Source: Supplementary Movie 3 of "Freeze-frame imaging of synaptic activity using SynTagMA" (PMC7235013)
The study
The authors build SynTagMA, a genetically encoded calcium-sensitive marker that can be converted from green to red by violet light when bound to calcium. They target it to pre- or postsynaptic sites and test it in cultured neurons, hippocampal slices and living mice.

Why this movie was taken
The postsynaptic version (postSynTagMA) also collects in the nucleus, so the authors tested it for following whole neurons in vivo. CA1 neurons of an adult C57BL/6J mouse express it from a virus (AAV2/9, synapsin promoter). The awake, head-fixed mouse is on a linear treadmill and is filmed through a chronic hippocampal window. Single panel, greyscale: green postSynTagMA fluorescence in one two-photon plane (980 nm excitation), which gets dimmer when calcium rises. Acquisition was at 30 Hz; the movie has 220 frames for a stated total of 4 min, about 1.1 s per frame if evenly spaced. No scale bar or clock is visible in the frames seen. That this is the water-reward session is likely but not stated.

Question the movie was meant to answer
Does green nuclear fluorescence change over time while the mouse is on the treadmill, and if so, in which nuclei and when?

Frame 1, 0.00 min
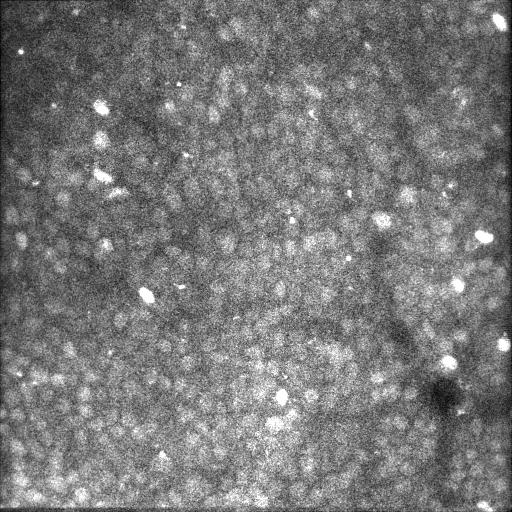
The CA1 pyramidal cell layer lies in the focal plane, and its neurons are reporting calcium mainly through their nuclei. PostSynTagMA couples a calcium-sensing fluorescent protein to a binder of the postsynaptic scaffold PSD-95. In the published binder design, molecules left over once PSD-95 is saturated use a zinc-finger domain to repress their own gene (PMC4700522), which explains the nuclear pool. When a CA1 neuron fires a burst, calcium entering the cell can pass freely through the nuclear envelope (PMC1950097), where it can drive activity-dependent transcription. Sensors of this family lose green fluorescence as calcium rises (PMC9871923), so the test is whether single nuclei dim and recover while the awake mouse is on the treadmill.

Many faint, rounded nuclei crowd the field, while a dozen or so bodies are far brighter. Four form a column: first, second, a slanted third and a smaller curved body just below it; another stands alone further down. Brightness probably reflects more sensor, and does not by itself mean quiet. The small bright puncta are unidentified. The dark branching track with a round dark spot is probably blood vessels. One frame gives only a baseline.

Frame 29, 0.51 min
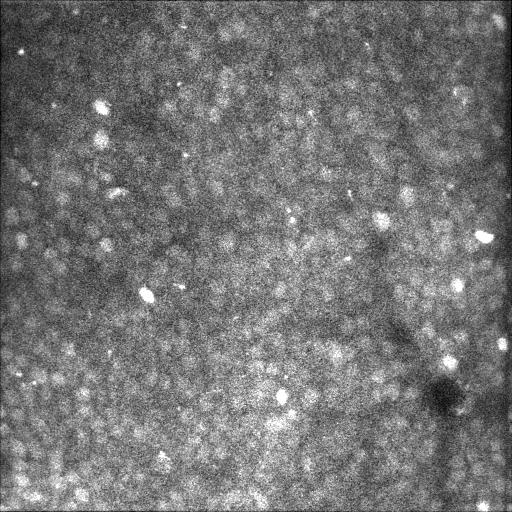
CA1 shows its first dimming of single nuclei, as a nuclear calcium rise would produce, while most nuclei hold steady. The slanted third body keeps its fluorescence until 0.38 min, then loses most of it by 0.51 min. The curved body just below is a separate object and does not change, and the first and second bodies stay bright. The far-corner body fades from about 0.47 min. At about 0.49 min a faint nucleus level with the first body, in the middle of the layer, also begins to dim.

Sensor breakdown is unlikely to be this selective. The tissue does shift slightly from about 0.40 min, so a body at the edge of the plane could be lost by movement. Against that, the third body fades without changing place, and its curved neighbour should also change if the plane moved far. Calcium and movement both remain possible for the two bright bodies, and recovery will be informative. The steady nuclei report no layer-wide calcium rise.

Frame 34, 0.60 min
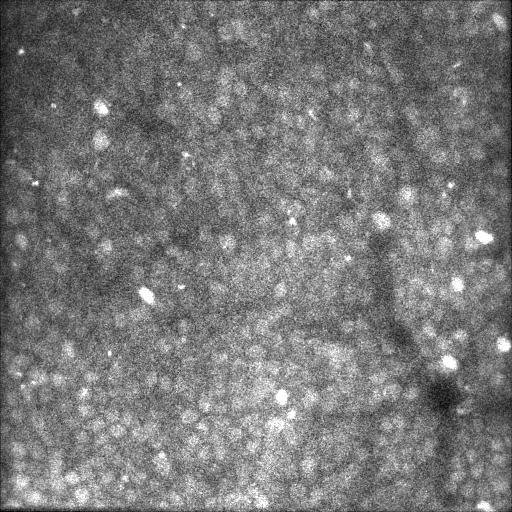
A few CA1 nuclei are in a dimmed state while their neighbours stay steady, which is the pattern expected when single neurons fire rather than the whole layer. The faint mid-layer nucleus that began to dim at 0.49 min stays dark. Another, in the same half of the layer as the bright column and level with its first body, has joined it since about 0.53 min. The slanted third body continues to fade, and the curved body beneath it keeps its shape and brightness, as do the first and second.

The tissue is also shifting slightly under the objective. The upper vessel branch changes in clarity within seconds, through small depth changes or perhaps vessel dilation, and the far-corner body is still weak. Such movement could contribute to losses at the field edge or in bodies lying shallowly in the plane. It does not readily explain isolated nuclei dimming among unchanged neighbours, so calcium is the better reading for the faint ones.

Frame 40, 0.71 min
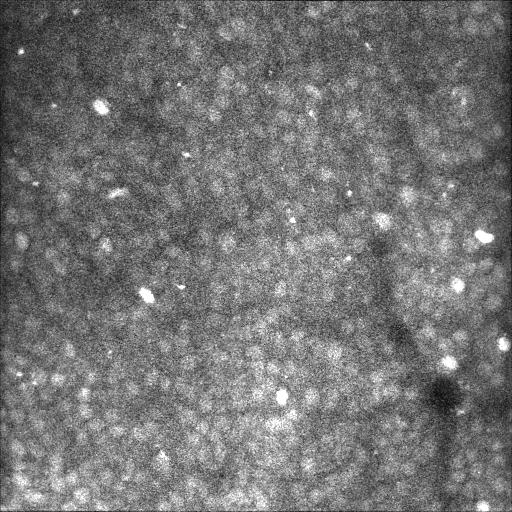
The column's second body dims, probably because calcium is rising in that nucleus. Its fluorescence begins to fall at about 0.60 min, half of it is lost by about 0.64 min and little remains at 0.71 min. It fades in place without being eaten away from one side, while the first body above and the curved body below stay bright.

Near-complete loss does not rule out calcium. Purified CaMPARI2, the sensor family used here, shows a nearly eightfold calcium-dependent fluorescence change (PMC6202339), so a strong calcium rise could take a bright nucleus close to background. An axial shift remains possible for this one body, especially as the third was lost nearby, and the far-corner body weakens again.

Faint nuclei behave independently. The mid-layer nucleus that dimmed at 0.49 min brightens again by 0.71 min, after about 13 s, while the one beside the first body stays dark. Recovery in one and persistence in another would be odd for a moving plane but ordinary for separately firing neurons.

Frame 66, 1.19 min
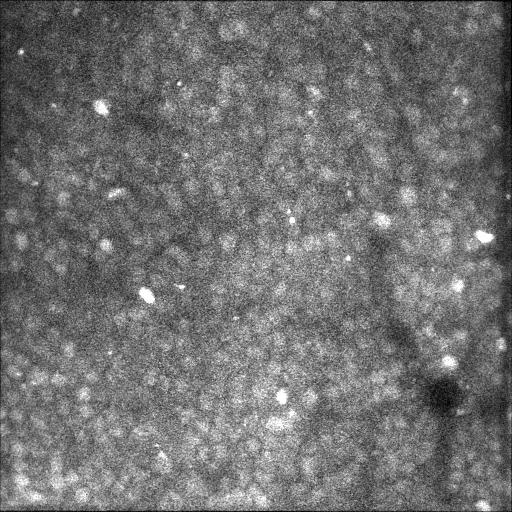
Scattered CA1 nuclei now dim one after another, the clearest sign so far of nuclear calcium responses. A nucleus midway between the bright body in the lower layer and the round vessel shadow fades at about 0.88 min and stays dark. A faint nucleus level with the first body loses its signal from 0.75 min, and one in a cluster far across the layer from the vessel is dark from 0.82 to 1.17 min. Each dims as a whole, some falling below the signal around them, while touching neighbours keep their brightness. A shift in depth should instead alter many nuclei at once.

Responses lasting many seconds probably reflect repeated firing, since the sensor itself releases calcium within seconds (PMC6202339).

Movement is present as well. The body at the vessel-side edge is clipped at about 0.79 min and again at 1.19 min, as a dark strip along that edge shows sideways displacement. The column's second and third bodies stay dim, while the first, the curved body and the isolated one stay bright.

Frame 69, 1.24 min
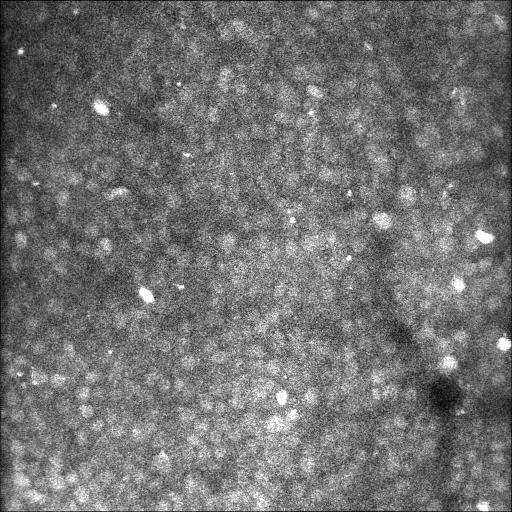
Nuclear calcium probably remains high in a few CA1 neurons while the brain settles from a sideways jolt. The nucleus midway between the lower bright body and the vessel stays dark throughout, as does the faint one level with the first body, although the tissue has moved back. Their dimming is therefore not tied to the displaced position.

The vessel-side edge body behaves differently. It is pale at 1.19 min, partly restored at 1.21 min and full by 1.22 to 1.24 min as the dark strip along that edge recedes, so sideways displacement had clipped it. This body gives the signature of movement, with one side lost and regained within about a second, against which the whole-nucleus changes elsewhere can be judged.

The column's second and third bodies remain dim. The first, the curved body and the isolated one stay bright, giving no sign of a large calcium rise in them.

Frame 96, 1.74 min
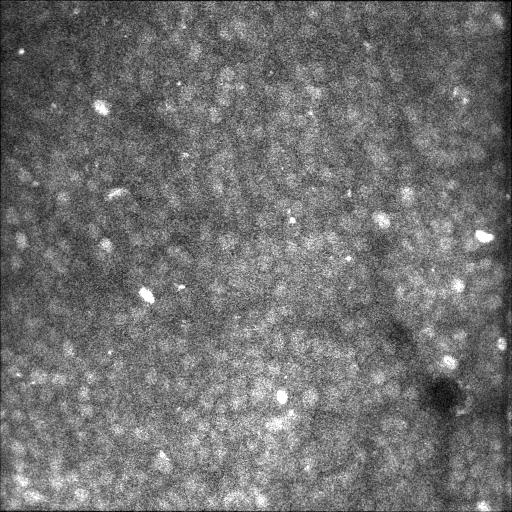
Several CA1 neurons scattered across the layer probably enter a period of raised nuclear calcium together and leave it about 25 s later. At about 1.26 min the nucleus in the centre of the field, one beside the lower vessel trunk and a touching pair level with the first body all dim within a second or two; others follow by 1.33 min, two of them in the cluster far from the vessel. Most brighten again between 1.6 and 1.74 min. The nucleus midway between the lower bright body and the vessel also recovers, after about 50 s dark.

Whole nuclei vanish and return among unchanged neighbours, so calcium explains this best. The loose grouping could reflect shared input or a change in behaviour, but neither is recorded here. A small depth change between two resting positions of the brain could contribute, although it should alter the edges of most nuclei.

At 1.74 min the brain jolts sideways again, clipping the vessel-side edge body. The second and third bodies stay dim, and the curved body is unchanged.

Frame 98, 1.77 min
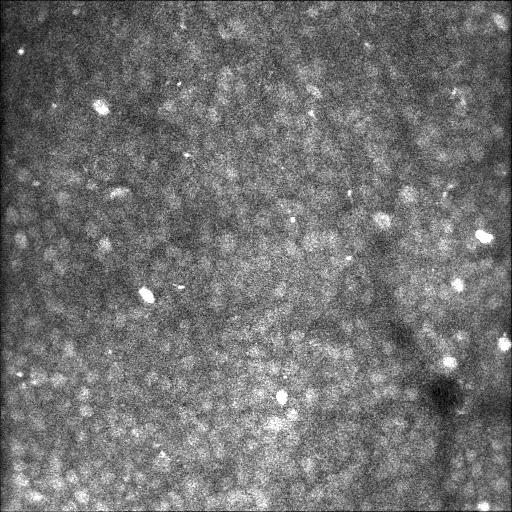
CA1 has fewer nuclei dimmed by calcium now, and the brain rebounds from the jolt at 1.74 min. The central nucleus, the one beside the lower vessel trunk and the one midway to the vessel have all regained most of their fluorescence and keep it through the rebound, as expected if calcium has been cleared from them rather than the plane having moved. One nucleus in the far cluster completes its recovery at about 1.75 min.

The body at the vessel-side edge recovers for another reason. It is full by 1.77 min as the dark strip recedes and the opposite edge darkens, regaining a missing side within about a second. The far-corner body also becomes fuller, and it tends to follow these jolts, so movement probably explains its changes here.

The column's second and third bodies remain dim. The first, the curved body and the isolated one stay bright, so any calcium signal is still confined to scattered cells.

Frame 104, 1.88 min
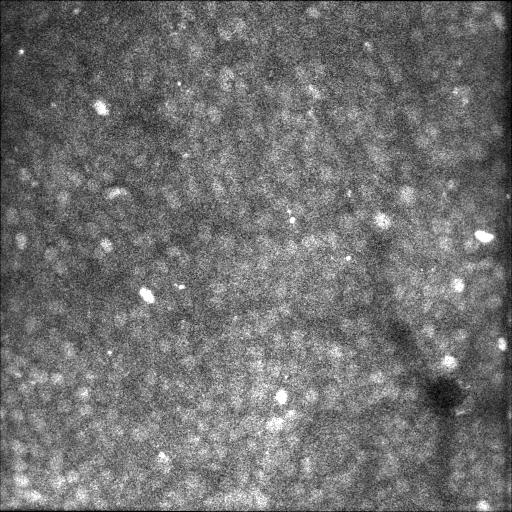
The CA1 nucleus beside the lower vessel trunk dims for a second time, at about 1.79 min, having recovered only some seconds before. One of the touching pair level with the first body dims again at the same time. Both fall as whole nuclei while the central nucleus and the one midway to the vessel stay bright. Repetition in the same nuclei, with different company each time, fits renewed firing of particular neurons and argues against a plane that simply moves between two positions.

A brief jolt follows. By 1.88 min the returning dark strip cuts the outer side from the vessel-side edge body, as at 1.19 and 1.74 min, and the far-corner body pales with it. The two dimmings began about 5 s earlier, while the tissue was still, so the jolt did not cause them.

The column's first body, the curved one and the isolated one stay bright through the shift, and the second and third remain dim.

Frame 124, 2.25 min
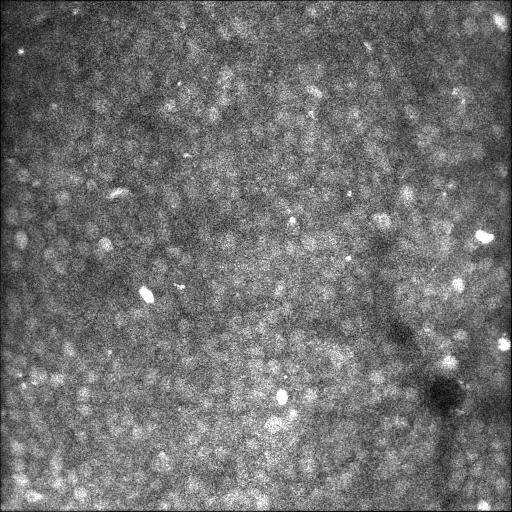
More CA1 neurons dim, including one of the brightest. The column's first body is nearly full at 2.05 min and falls to background by about 2.08 min, in place and as a whole. The brightest nucleus of the cluster far from the vessel drops within about 3 s at 1.99 min and recovers over several seconds by 2.16 min, while the nucleus touching it hardly changes. A steep fall and slower return is what a calcium transient looks like in a sensor that dims. Another cluster nucleus is dark from 2.03 min, and the one beside the lower vessel trunk recovers by 2.17 min.

The brain is displaced sideways for most of 2.01 to 2.21 min, clipping the edge body and weakening the far-corner one, so movement may contribute to the first body's loss. But the edge body is whole again by 2.25 min and the first body is still dark, and the curved body below it has not changed. Sustained nuclear calcium is now the likelier cause, though a lasting tilt is not excluded.

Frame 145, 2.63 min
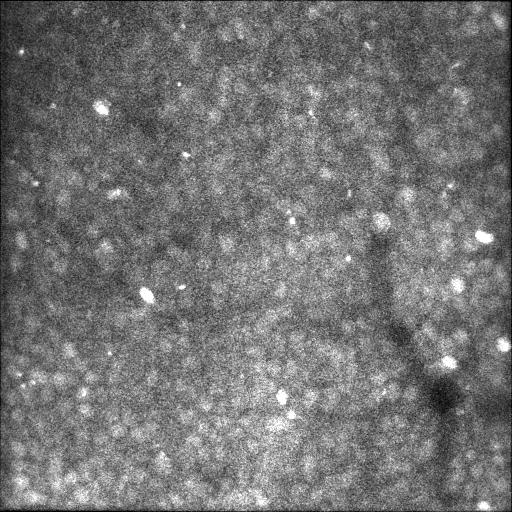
The column's first body recovers, and different CA1 nuclei dim around it. The body is still near background at 2.32 min and bright by 2.37 min, regaining its original outline. Falling calcium would do this, and it happens after the tissue has returned from its displaced position, so it is not simply the reversal of a jolt.

Meanwhile the central nucleus goes dark from 2.43 to 2.54 min and then returns, and one in the far cluster dims from 2.39 to 2.58 min. Its companion stays dark, as it has since 2.03 min. The nucleus between the first body and the touching pair begins to fade at about 2.56 min. Neurons are therefore rising and clearing at different times in a largely still field, which is hard to produce by moving the focal plane.

Bodies that return to full brightness show that their losses were neither bleaching nor damage. The isolated body and the curved one stay bright, and the layer shows no shared dimming.

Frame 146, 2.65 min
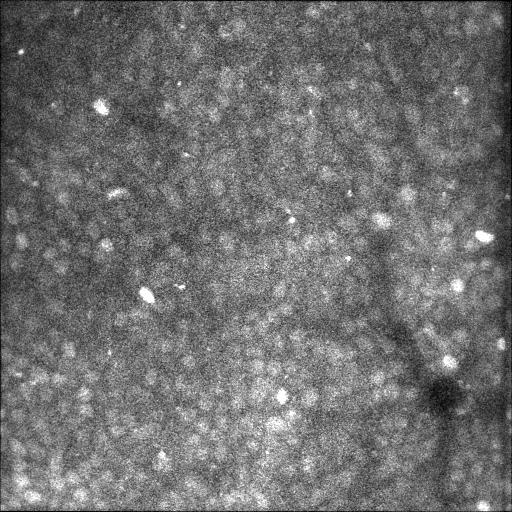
CA1 shows no new nuclear calcium response in this step of about one second, but the brain jolts sideways. The body at the vessel-side edge loses its outer side as the dark strip returns, as at 1.19, 1.74 and 1.88 min, and the far-corner body pales. Several puncta weaken, so the plane probably shifts a little in depth as well. So abrupt a shift suggests a step or lick, though behaviour is not shown.

The nuclei that were already dim stay dim. They include one in the far cluster and the one between the first body and the touching pair, both of which faded while the tissue was still. The column's first body, the curved one and the isolated one stay bright, and the central nucleus keeps the fluorescence it has regained. A jolt of this size therefore does not by itself make whole nuclei disappear, which strengthens the calcium reading for those that do.

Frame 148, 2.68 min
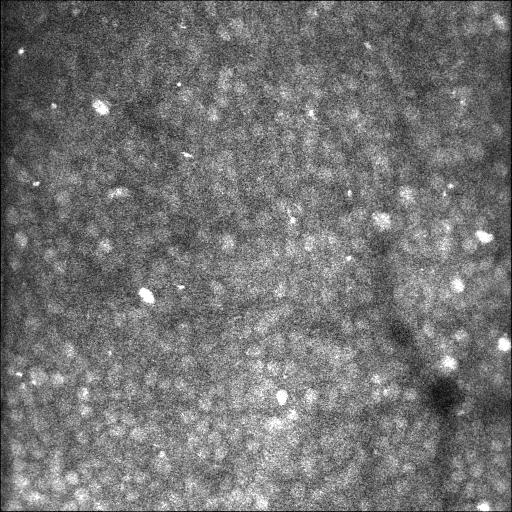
CA1 shows no new nuclear calcium response over these two seconds; the brain is rebounding from the jolt at 2.65 min. The body at the vessel-side edge is whole by 2.68 min as the dark strip recedes, as in the recoveries at 1.22 and 1.77 min, and the far-corner body becomes fuller with it. Regaining one side of a body in about a second is the mark of displacement and not of calcium clearing.

The nuclei that were dim before the jolt, including one in the far cluster and the one between the first body and the touching pair, do not return with the tissue. Their darkness therefore does not depend on the displacement and probably reflects calcium that is still raised.

The first, curved and isolated bodies stay bright, and the second remains dim. This brief displacement neither reproduces nor explains the first body's earlier loss.

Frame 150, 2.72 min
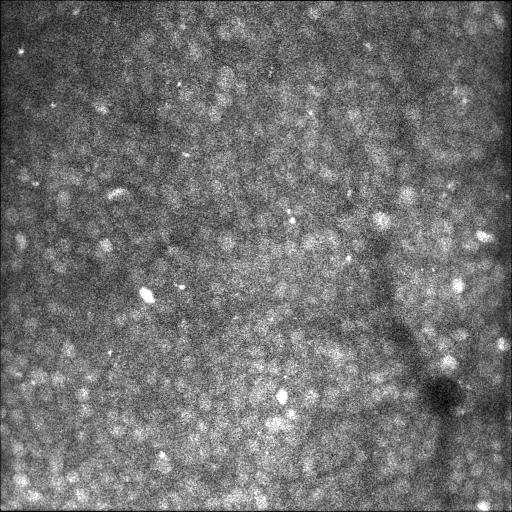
The column's first body dims for the second time, probably through another rise of nuclear calcium. It is bright at 2.70 min and has lost about half its fluorescence by 2.72 min, within about a second, leaving a pale remnant in the same place. A rapid fall suits a burst in that neuron.

The timing does call for caution, because the dark strip returns at 2.72 min and clips the vessel-side edge body, so the brain moves in the same second. Yet the same body stayed bright through the similar jolt at 2.65 min, and the curved body below it keeps its brightness now. Movement would have to act on one body and spare its neighbour. The cause cannot be settled without a calcium-insensitive signal.

Elsewhere a nucleus in the far cluster, dark since 2.03 min, is regaining its fluorescence, a change in the opposite direction. The isolated body and most other nuclei hold steady, so there is no layer-wide response.

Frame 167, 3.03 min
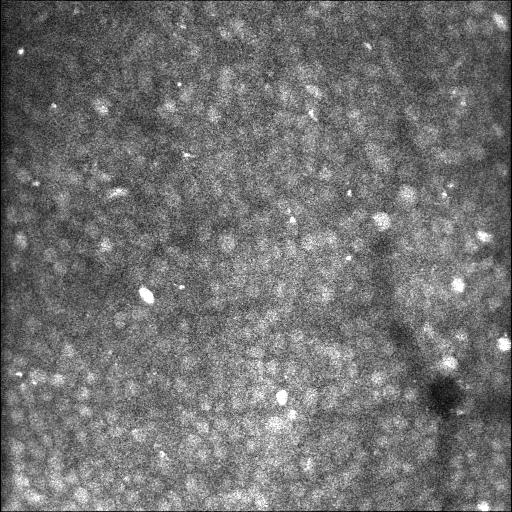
The column's first body reaches its low point and then slowly regains its fluorescence, a time course that fits calcium clearing from a nucleus. It is near background at 2.78 min, and by 3.03 min it has recovered more than half of what it lost. The vessel-side edge body is whole from about 2.78 min, so the tissue was back in place when the first body was at its darkest. Its gradual return over some 15 s does not follow any jolt.

Other neurons are active in turn. One of the touching pair level with the first body, a nucleus in the far cluster and one beside the lower vessel trunk all dim at about 2.78 min and stay dim, while the nucleus between the first body and the pair returns. The central nucleus stays bright.

The bright body beyond the vessel begins to weaken, slowly and without changing place. The slanted third body, dim since early in the movie, also brightens slightly. Changes this slow could be sustained calcium or gradual depth drift.

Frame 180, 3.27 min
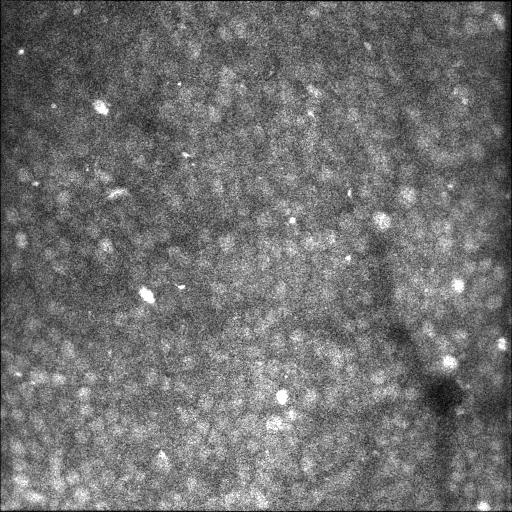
The first body completes its recovery while the bright body beyond the vessel fades to a trace. The first returns gradually and is strong from about 3.2 min, ending a second cycle of dimming and recovery. The body beyond the vessel has been losing fluorescence for about half a minute and is nearly gone at 3.27 min. It keeps its place and outline as it dims, and the faint nucleus touching it does not change. Calcium building up in that neuron could explain this; a slow tilt at that side of the field also could.

Among faint nuclei, one in the far cluster recovers at about 3.25 min, while one of the touching pair and one beside the lower vessel trunk stay dim. The nucleus midway to the vessel dips briefly at 3.16 to 3.20 min and returns.

A sideways jolt at 3.27 min clips the vessel-side edge body but leaves the first, curved and isolated bodies bright. The layer shows no shared calcium rise.

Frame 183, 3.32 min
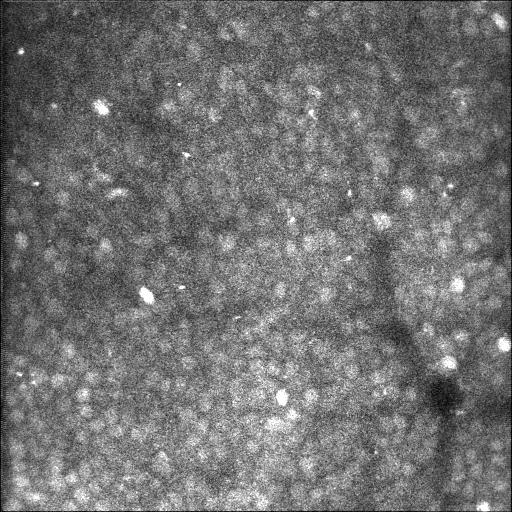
The CA1 nucleus midway between the lower bright body and the vessel dims again, at about 3.29 min, probably starting a second long calcium response. It falls as the tissue is moving back toward its resting position, which would tend to restore a nucleus and not hide it, and the nuclei around it are unchanged.

The brain rebounds from the jolt at 3.27 min. The vessel-side edge body regains most of its missing part by 3.29 min and is whole by 3.31 min as the dark strip recedes, too fast and too one-sided for calcium clearing, and the far-corner body becomes fuller.

The first, curved and isolated bodies stay bright. The body beyond the vessel remains faint although the tissue has rebounded, so the jolt was not its cause; sustained calcium or slow drift remain open. One of the touching pair level with the first body is still dim, and most nuclei hold steady.

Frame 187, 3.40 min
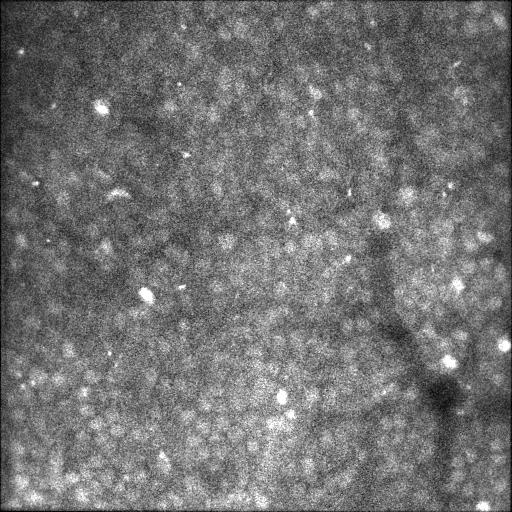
Nuclear calcium probably keeps rising in the nucleus midway to the vessel, which goes on darkening over these five seconds until little of it stands out from its surroundings. The vessel-side edge body stays whole throughout, so no sideways jolt accompanies this. The faint nucleus level with the first body, in the middle of the layer, is also dark, as it was earlier in the movie, and one of the touching pair beside it has not recovered.

A small depth drift may be under way too. The far-corner body pales from 3.36 min and some puncta fade or emerge while the field is laterally still. Such drift could mimic a slight dimming, so only the strong whole-nucleus losses are good evidence of calcium.

The first, curved and isolated bodies stay bright, the body beyond the vessel remains faint, and the layer shows no shared dimming.

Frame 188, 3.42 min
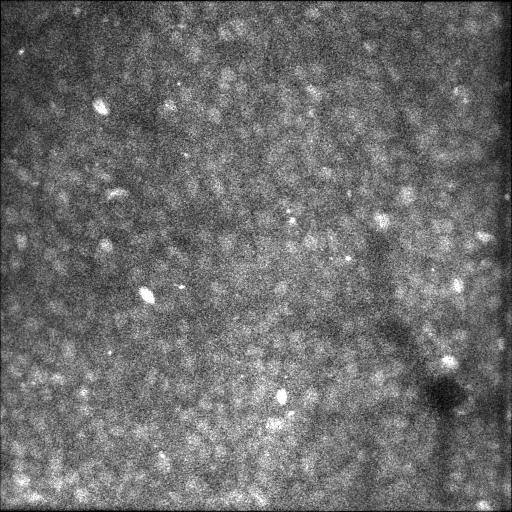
CA1 shows no distinct new nuclear calcium response in this step of about one second; the brain jolts sideways. The vessel-side edge body drops from whole to a pale sliver as the dark strip returns, and the far-corner body and several puncta weaken with it. Puncta carry no obvious reason to share a nuclear calcium rise, so the tissue probably shifts in depth as well.

The nucleus midway to the vessel is still dark, as it had become before the jolt, and the first, curved and isolated bodies stay bright, as in the jolts at 2.65 and 3.27 min. The body beyond the vessel is pale but visible.

The movement and the nuclear changes therefore remain separable: the jolt acts at once on the field edge and on puncta across the tissue, whereas the dimmed nuclei are single cells that faded while the tissue was laterally still.

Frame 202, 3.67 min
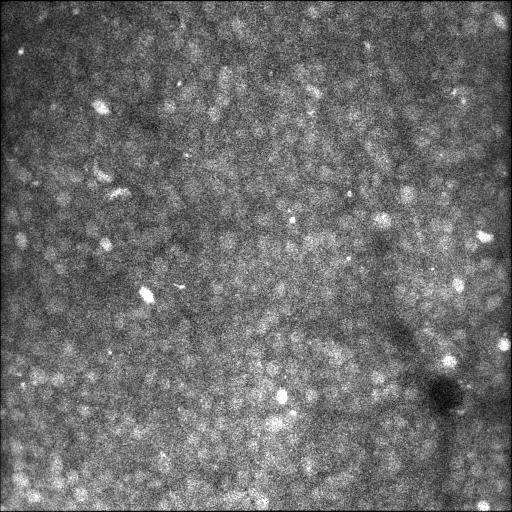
CA1 nuclei continue to dim and recover separately while the brain stays displaced sideways, relaxing only partly near 3.45 min, until it returns at 3.67 min. The nucleus beside the lower vessel trunk dims for a third time from about 3.56 min, as the one midway to the vessel recovers. A far-cluster nucleus dims from 3.58 min, and the brightest in that cluster falls at 3.67 min. The pair level with the first body is bright again.

The column's second body, dim since 0.64 min, reappears at about half its first brightness by 3.45 min and fades again near 3.63 min. The body beyond the vessel also returns by about 3.49 min. Both changes begin as the tissue is displaced, so a shift in depth could have brought them back into the plane; calcium clearing is possible but less secure.

The slanted third body is now clearly visible, continuing a slow return that began before this displacement. The curved body below it is unchanged.

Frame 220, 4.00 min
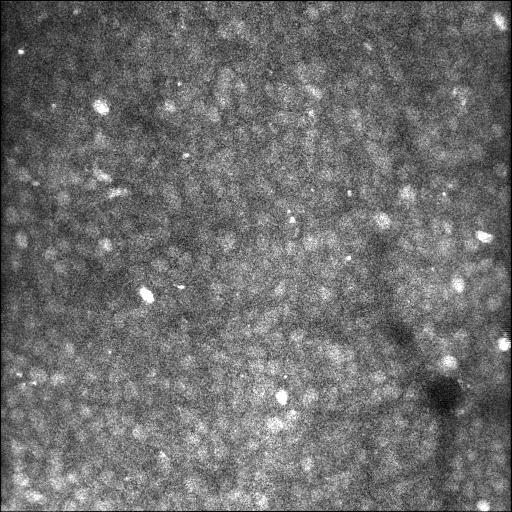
CA1 ends the session with some nuclei still dimmed and others recovering, the pattern of neurons raising and clearing nuclear calcium independently. The brightest nucleus of the far cluster and the one beside the lower vessel trunk stay dark to the end, while the nuclei touching them remain visible. A nucleus between that cluster and the lower bright body fades at about 3.84 min and does not return. Another cluster nucleus recovers by about 3.75 min, and one near the upper end of the vessel branch dims from 3.76 to 3.89 min and comes back. The edge body stays whole, so no strong jolt accompanies these changes.

The column's second body, faint again at 3.69 min, brightens partly, and the slanted third stays partly restored. Both could reflect slow calcium clearance or slow depth drift. The first, curved and isolated bodies stay bright.

Repeated, selective dimming of whole nuclei in a still field is good evidence for nuclear calcium responses, though without a calcium-insensitive reference single cases stay uncertain. Nuclei that never dimmed lose only about 7% of their signal over the session, so bleaching is slight.

